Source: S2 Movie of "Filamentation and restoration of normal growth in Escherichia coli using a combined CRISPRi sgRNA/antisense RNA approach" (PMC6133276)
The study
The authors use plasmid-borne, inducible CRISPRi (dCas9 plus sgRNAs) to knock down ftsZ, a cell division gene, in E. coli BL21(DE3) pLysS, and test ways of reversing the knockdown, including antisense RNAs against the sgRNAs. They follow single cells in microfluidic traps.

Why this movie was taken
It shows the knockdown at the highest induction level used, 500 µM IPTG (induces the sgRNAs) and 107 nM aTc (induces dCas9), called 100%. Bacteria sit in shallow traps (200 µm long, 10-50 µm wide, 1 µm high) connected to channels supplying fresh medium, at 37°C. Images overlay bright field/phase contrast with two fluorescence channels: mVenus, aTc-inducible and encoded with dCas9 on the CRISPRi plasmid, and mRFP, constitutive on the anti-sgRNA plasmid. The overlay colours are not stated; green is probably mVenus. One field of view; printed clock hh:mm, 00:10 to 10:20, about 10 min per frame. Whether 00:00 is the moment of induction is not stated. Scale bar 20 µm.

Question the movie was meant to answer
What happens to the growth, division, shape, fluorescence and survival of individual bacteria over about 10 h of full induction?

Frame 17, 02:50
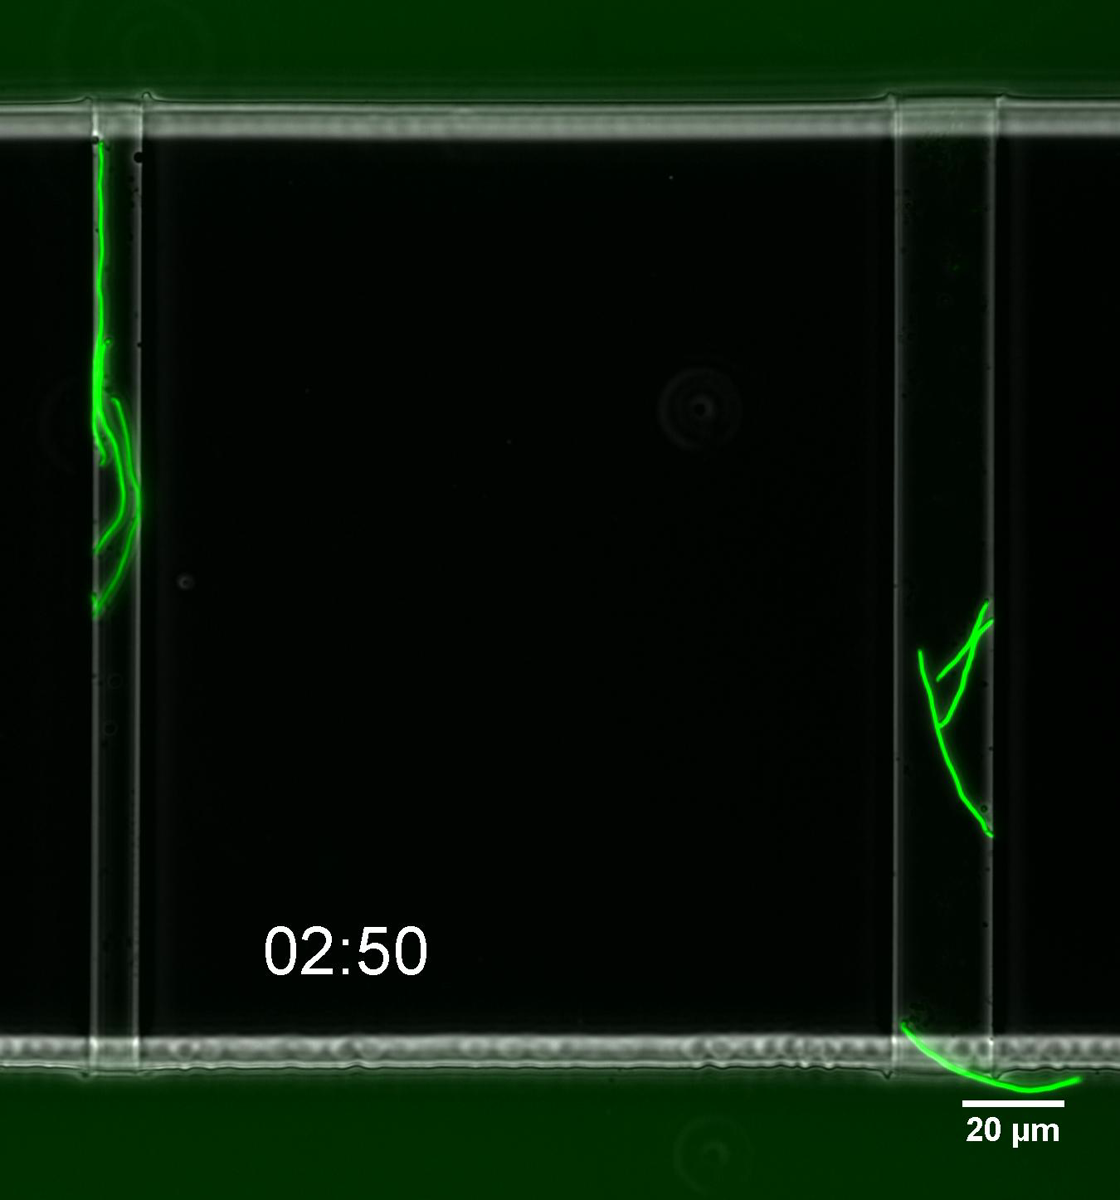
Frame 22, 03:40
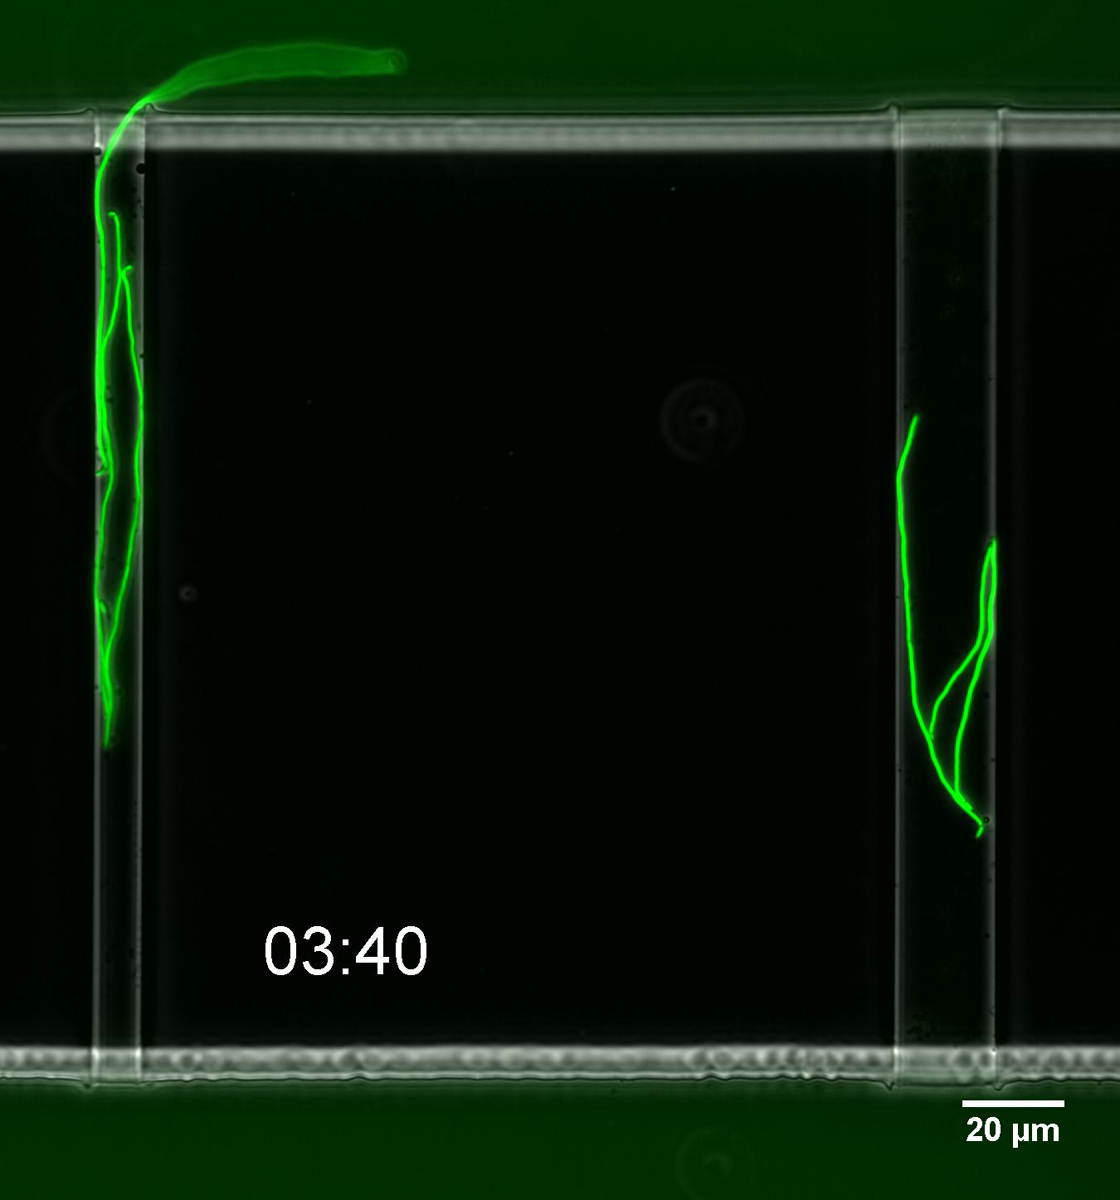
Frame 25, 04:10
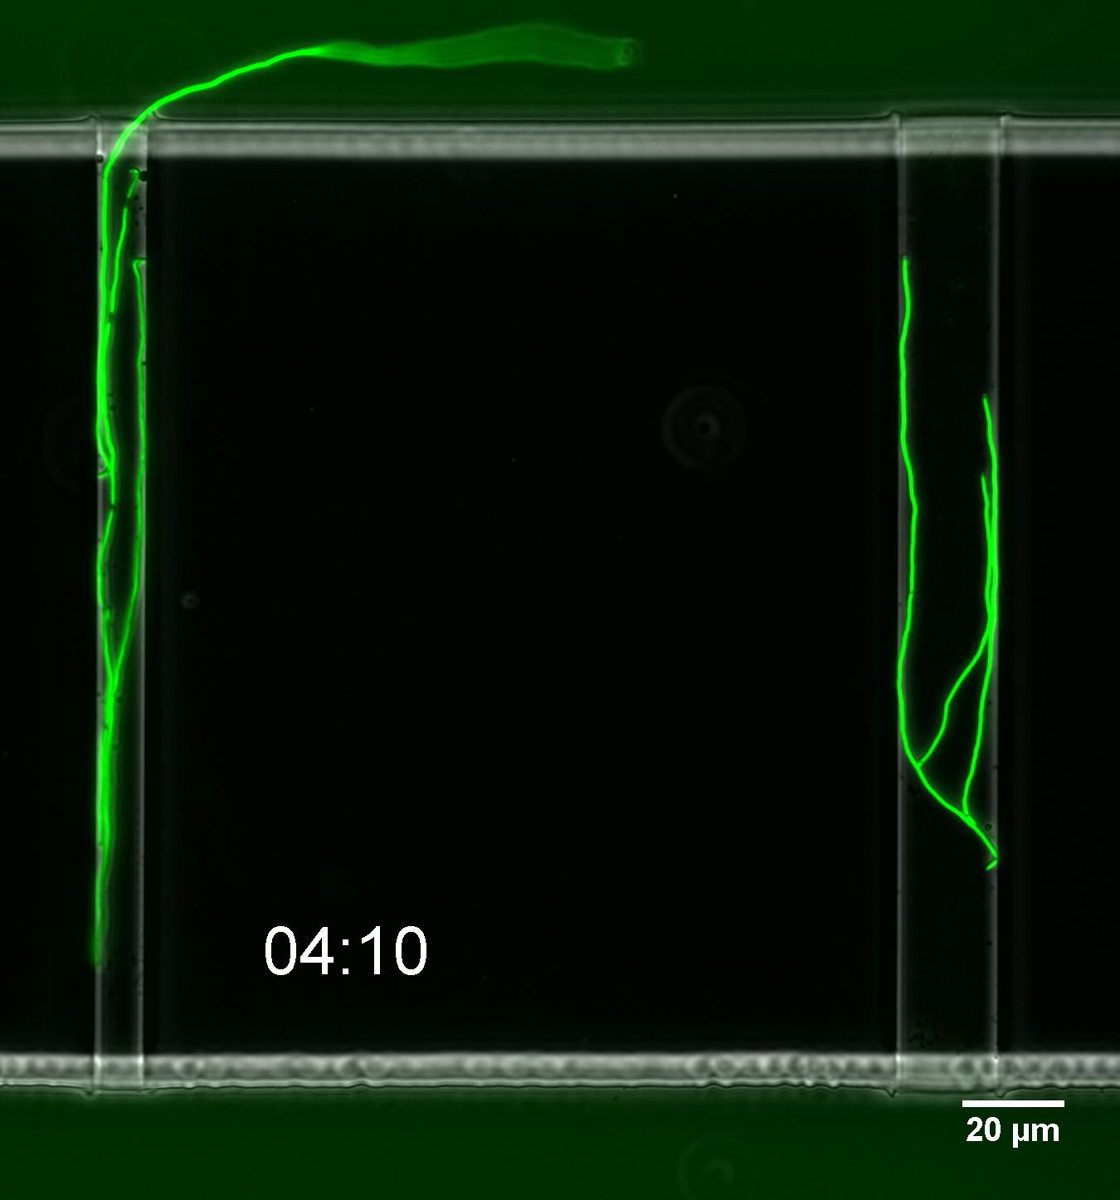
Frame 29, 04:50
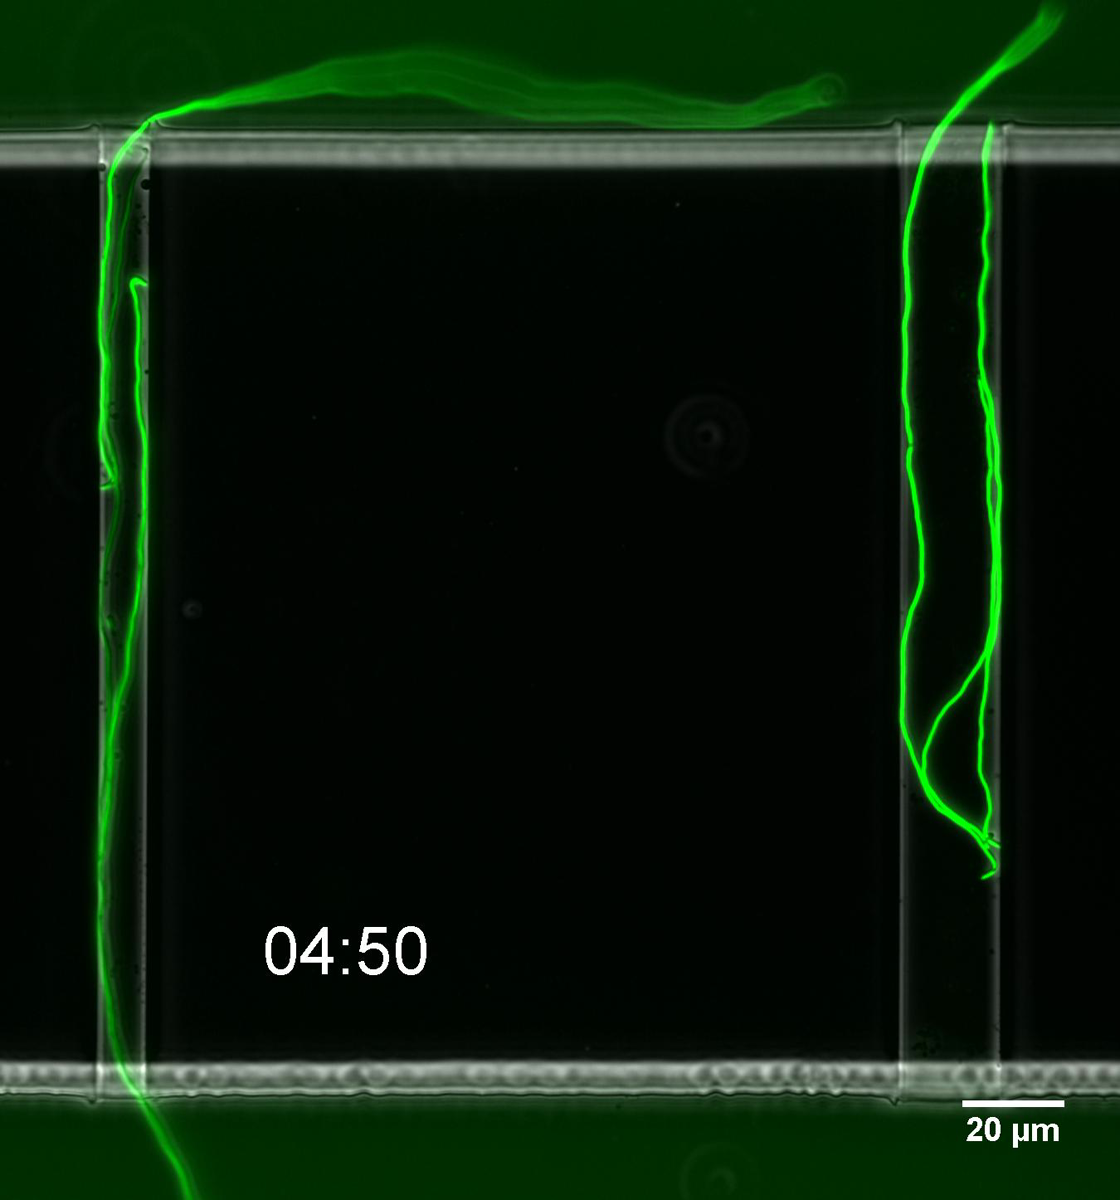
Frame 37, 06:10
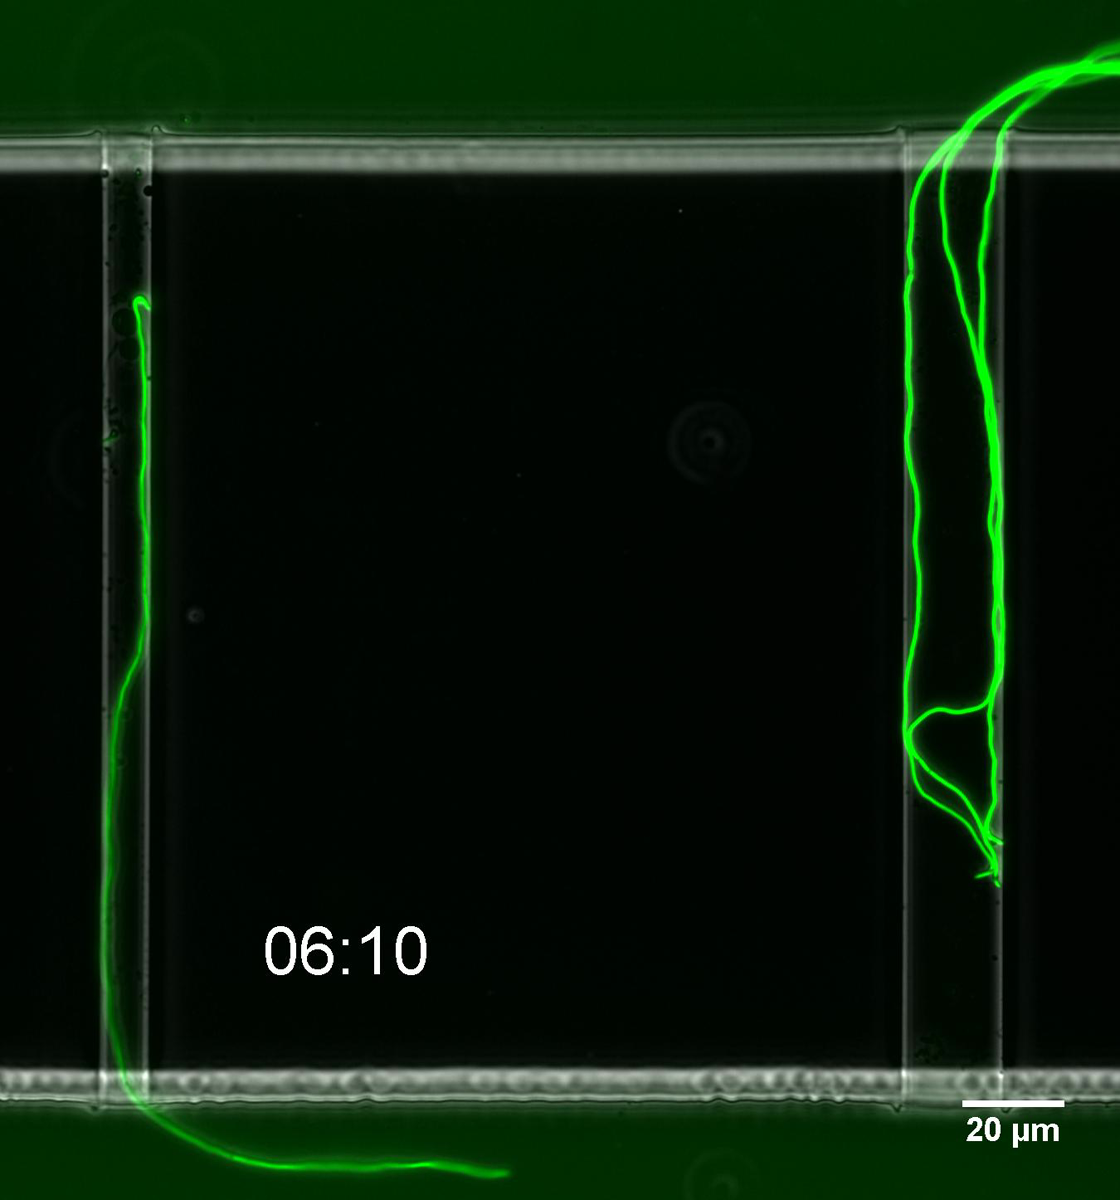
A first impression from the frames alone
Hinged pole tips stay about 2-4 µm long while the rest of the cell lengthens several-fold. Frames: the hook at the inner end of the best-resolved filament is seen from about 03:20 to 09:20 and keeps almost the same length, while the cell grows from tens of µm to nearly 200 µm. Similar short tips appear on at least two other filaments, one set off by a dark gap from 05:40. Established: side-wall insertion should lengthen a growing segment in proportion to the rest, and the inert polar cap is usually shorter than this. Inference: the tips may be growth-silent pole compartments, such as minicell-like products of a polar septum made as FtsZ fell. Alternatively, the hinge is a mechanical kink at the wall that slides along the cell.

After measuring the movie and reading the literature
Short hinged end pieces on undividing bacterial filaments
When E. coli is stopped from dividing and grows into very long threads, four threads in this movie carried a 2-4 µm end piece joined by a sharp bend or dark gap; where it could be followed it barely lengthened while its thread grew, but only one of the four seemed to outlast its thread.

What cannot be settled comes first. No DNA stain, wall label or photobleaching exists, so whether these end pieces are sealed, lack a chromosome, or have stopped making wall is untested. The one available test, what happens when the filament is lost, went against sealing in three of four tips: A, B and C disappeared with their filaments. They may have washed away or burst too.

What is seen: bacteria unable to make the FtsZ ring elongate without dividing, and four filaments in this movie end in a short, sharply angled tip. Both lengths could be measured in one, A. Its tip goes from 2.4 to about 3.0 µm between 03:10 and 04:40, while its body grows from 53 µm to at least 142 µm; in proportion, the tip would be about 6.5 µm. It later reaches 3.7-4.3 µm, so growth is slow rather than absent. B stays near 3.0-3.6 µm by hand points. C is about 2 µm by its dark gap, though hand points drift to 3.0. A narrow-trap tip the reader did not name, N1, stays at 2.3-2.9 µm. The hook the reader did name is a smooth bend.

In A, the hinge is not imposed by the wall: it sits 12-15 pixels off it at 03:20-03:40 and moves about 6 µm relative to a fixed mark at constant distance from the pole. This was not measured in the others.

The case for a sealed compartment is N1. When its body fell to background, a tip-sized stub kept more than half its signal and faded over about two hours; the smooth hook left nothing. It is one event, and the stub had moved about 10 µm between frames. A's tip also fades in step with its body, though bleaching or automatic exposure could do that.

I favour a late near-polar septum or arrested constriction, closed or partial. 'Minicell-like' goes too far: 2-4 µm is newborn size.

Repetition is thin: one small bead behind a gap in S3, smooth ends in S4. The paper does not report the tips in the text read or in Figs 1, 3, 4, 5, S1, S7 or S8, though it cites stalled constrictions after FtsZ loss. The nearest paper opened, PMC5061873, describes nonseptated FtsZ-deprived filaments. This is a modest new case of a known kind.

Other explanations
1. Partial constriction with connected cytoplasm and a slow-growing end wall. Counted within the 60% above; about 25% as the general case. For: A fades with its body; 3 of 4 tips vanish with the filament; the tip still grows slowly; stalled constrictions after FtsZ loss are known (cited). Against: N1's retained signal and the clear gap in C.
2. Mechanical kink at the wall. About 15% for the group, low for A. For: every hinge ends near a wall, and the named narrow-trap hook is a smooth bend. Against, measured in A only: the kink is off the wall at f20-22 and moves about 6 µm relative to a wall mark at fixed distance from the pole.
3. A separate short cell lying against the filament end. About 10%. For: C's tip is almost detached. Against: none is seen arriving, and tips stay attached for hours.
4. Display artefact (saturation, halo, phase shadow of the wall). About 5% for bends; higher for single gap values. Against: features persist, rotate with the cell, and A's remains in unsaturated late frames.
For N1 alone, a further rival is collapsed lysis debris holding dye; the smooth hook left no such remnant (14, background), which argues mildly against it.

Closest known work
Nearest opened: PMC5061873 (passages read), FtsZ-deprived E. coli. Same: FtsZ loss, long filaments, weakened cells. Differs: calls the filaments nonseptated, and no short polar compartment appears in the passages read. What is left as new: short hinged end pieces on filaments during CRISPRi of ftsZ, with one measured as lagging its body.
PMC9233674 (passages read), UPEC filaments: first divisions mostly away from midcell and towards the poles, small newborns pinched off; but FtsZ is present and newborns go on dividing.
PMC5345879 (passages read): asymmetric divisions give daughters with no or partial chromosomes in cells lacking division-site positioning.
PMC6147132 (passages read): minicells bud from poles and cannot replicate; min mutant, small and spherical.
PMC8510551 (passages read): CRISPRi of essential genes gives filaments and lysis; no polar tips in passages read.
The source paper's ref 11 on stalled constrictions was not opened and may be the nearest precedent.

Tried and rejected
Whole-frame registration failed for early frames, so hinge motion was read against the round wall mark. Automatic gap-to-pole lengths for A often put the minimum at the edge of the window; hand points used. Body lengths for f25-28 dropped (search limit). The S3 green/red ratio test for isolation was inconclusive because of colour offset and saturation. The spot left at A's hinge after f58 was considered as a surviving tip and rejected: bright in all channels, at the hinge, and present before the filament was lost. The general claim that sealed tips outlast lysis was withdrawn after the tip tally (1 of 4). The box test for B at f45 was spoiled by a neighbouring filament; B's loss is read from the image.

